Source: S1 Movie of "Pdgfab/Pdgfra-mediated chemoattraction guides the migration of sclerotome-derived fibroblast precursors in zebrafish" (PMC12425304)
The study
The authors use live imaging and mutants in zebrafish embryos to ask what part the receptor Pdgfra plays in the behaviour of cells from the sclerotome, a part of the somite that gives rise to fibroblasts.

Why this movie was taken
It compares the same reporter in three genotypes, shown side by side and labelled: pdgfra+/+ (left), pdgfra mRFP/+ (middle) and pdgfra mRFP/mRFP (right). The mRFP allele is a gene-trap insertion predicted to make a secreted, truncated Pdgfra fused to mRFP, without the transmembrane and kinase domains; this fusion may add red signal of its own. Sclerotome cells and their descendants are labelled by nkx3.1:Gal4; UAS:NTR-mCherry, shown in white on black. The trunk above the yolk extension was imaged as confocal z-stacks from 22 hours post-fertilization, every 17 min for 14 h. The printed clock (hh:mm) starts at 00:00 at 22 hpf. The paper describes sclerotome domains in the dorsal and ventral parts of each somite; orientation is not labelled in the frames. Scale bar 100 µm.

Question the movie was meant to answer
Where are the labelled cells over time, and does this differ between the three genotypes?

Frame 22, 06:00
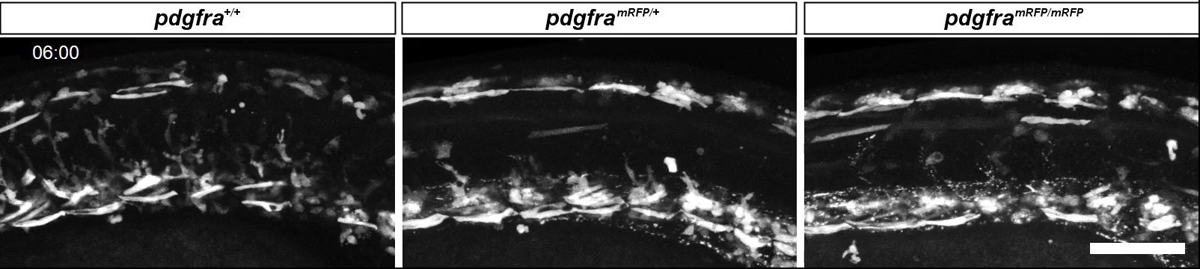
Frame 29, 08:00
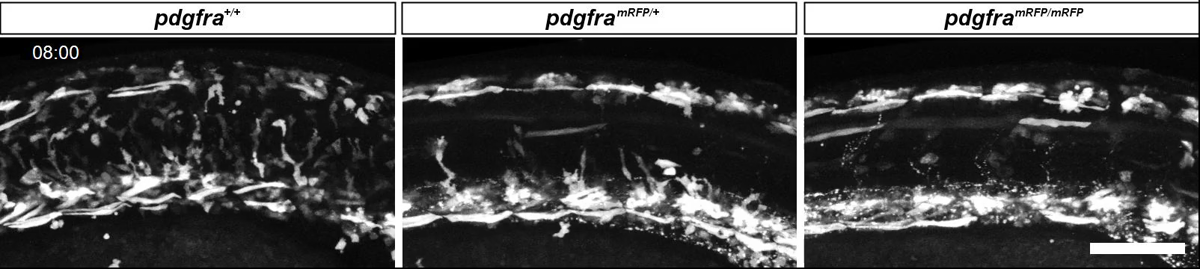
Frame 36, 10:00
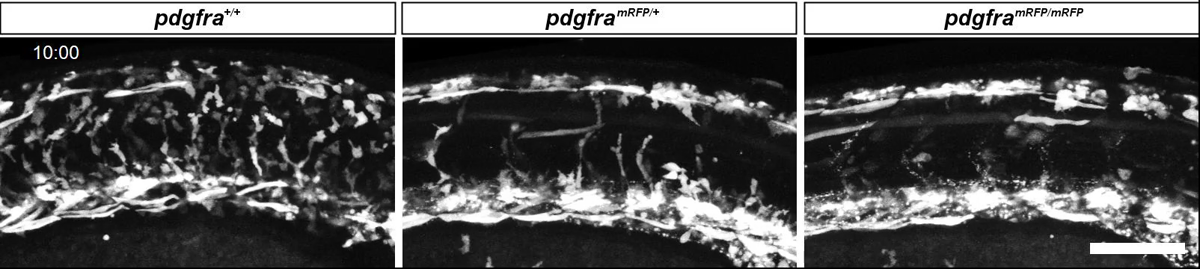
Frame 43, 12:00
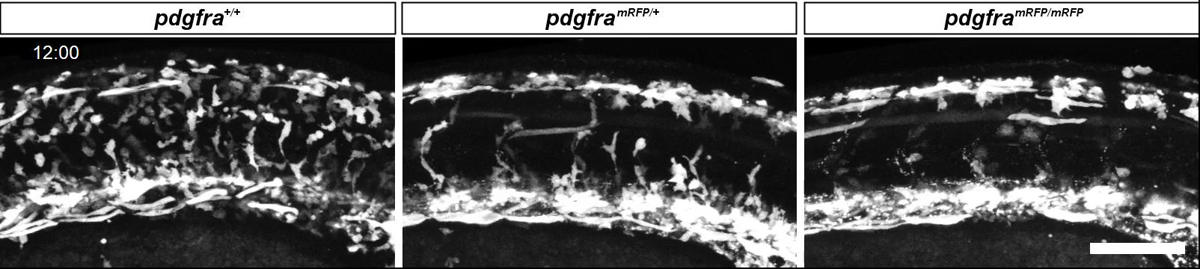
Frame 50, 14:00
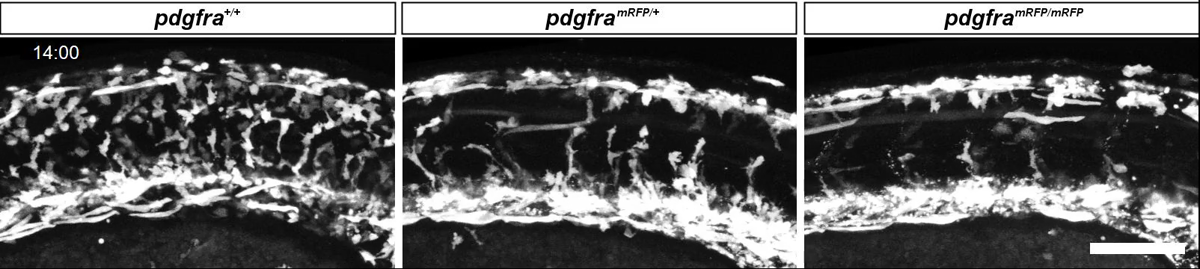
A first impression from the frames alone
Receptor dose may change the route as well as the number of migrants. Seen: wild-type cells occupy the gap broadly, with many branched cells between upright ones. Heterozygous cells are almost all in narrow upright columns, with the space between columns nearly empty, and the few homozygous climbers also follow upright dotted strings. A uniform loss of cells would thin the network everywhere; here an upright track is kept preferentially. Inference: one segmental route may tolerate low Pdgfra signalling, while spread between tracks does not. Alternatively, tracks simply fill first and the mutants are stopped at an early stage.

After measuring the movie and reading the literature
Mutant fish: few migrating cells, in sparse columns
In one zebrafish embryo with reduced Pdgfra signalling the few migrating cells stand in sparse upright columns that at first look like an earlier stage of a normal embryo but late in the movie are somewhat more bunched than simple cell loss predicts, and the cause is untested.

First, what cannot be settled: there is one embryo per genotype, no vessel or somite-boundary marker in the wild type or heterozygote, and no 3D tracking. Route choice itself is therefore untested.

The reader saw labelled fibroblast precursors filling the gap in the wild type but standing in upright columns in the heterozygote, and argued that uniform loss would thin the network everywhere, so a track must be favoured.

The contrast is real in these embryos: final coverage of the trunk axis is 0.78 in wild type and 0.55 in the heterozygote, with the same order at all three thresholds. The heterozygous columns are not one per segment, and cells lie between some of them by the end. The homozygous dotted strings are described in the paper as decoy-receptor puncta within vessels, so climbing cells did not make them. Four late homozygous objects lie 2 to 16 px from strings placed by eye (P = 0.027), but vessel, boundary and exit point nearly coincide.

I tested the reader's argument directly by removing wild-type objects at random until the signal area equalled the heterozygote's. The result is mixed. Up to frame 40, 13 of 16 comparisons fit uniform thinning. At frames 44 and 47, 8 of 8 show the heterozygote more bunched than thinning predicts, and this survives brightness equalisation. At frame 50, 2 of 4 do. These settings share the same pixels and are not independent. Daughter cells staying together could also produce the effect.

The wild type at frames 12 to 22 also has four to nine separated bands before filling in, so a sparse pattern is a normal early state. The heterozygote, however, keeps 7 to 10 bands for about 24 frames, and its late coverage is lower than in area-matched wild type, which counts against simple delay. A periodicity test was negative in both genotypes, but its control shows it would miss columns with a few strays.

In the ligand mutant of S3 Movie (one embryo) sparse upright cells later increase, from 0.14 to 0.77 coverage.

Figure 2A pictures these embryos, and the paper reports reduced migration in both mutants; in the passages read it does not analyse columns. It attributes the heterozygote to a dominant-negative decoy, not receptor dose. Earlier work describes metameric sprouting from the posterior end of each ventral somite.

I conclude that fewer, later cells leaving ordinary exit points explain most of the pattern. A late, modest bunching in one heterozygote is left over, and its cause is open.

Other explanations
(a) Spread between columns is selectively weakened while entry at segmental sites continues (about 20%). For: 8 of 8 late comparisons; 3-4 HOM objects near strings. Against: absent at f30 and f37 (0 of 8), partly gone at f50 (2 of 4), columns off a single track, one embryo.
(b) Local clustering of daughter cells or larger, overlapping cells, which makes objects non-independent and lowers coverage without any route effect (about 12%). Not tested; needs cell tracking.
(c) Different stage, tilt, depth or mosaic Gal4 between embryos (about 8%). Brightness alone is unlikely, since equalising it kept the late effect. HOM strings are mRFP puncta in vessels, not tracks laid by cells.

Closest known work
Nearest: PMC12425304 (source, opened), same embryos, reduced migration; no column analysis found. PMC6235400 (opened, passages): metameric sprouting of sclerotome cells and exit always at the posterior end of the ventral somite in wild type; same segmental start, no pdgfra mutants. PMC7644104 (opened, passages): sclerotome-derived perivascular fibroblasts on intersegmental vessels; no pdgfra mutant passage seen. PMC5374395 (abstract only): pdgfra gene trap in heart. Left as new: only the late excess bunching in one heterozygote and the position of 3-4 homozygous cells near vessel puncta.

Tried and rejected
Structure-tensor orientation: dominated by fibres and puncta. HOM area in a check: contaminated by both. Periodicity: uninformative beyond strict columns. First run of the thinning test gave no output; a reduced version ran. My first reading, that delay explains the whole pattern, was narrowed after that test. No repeated frames; gap saturation at most 0.2%. Tests that could not be run: replicate embryos, vessel or myoseptum markers, later imaging, single-cell tracking in 3D.

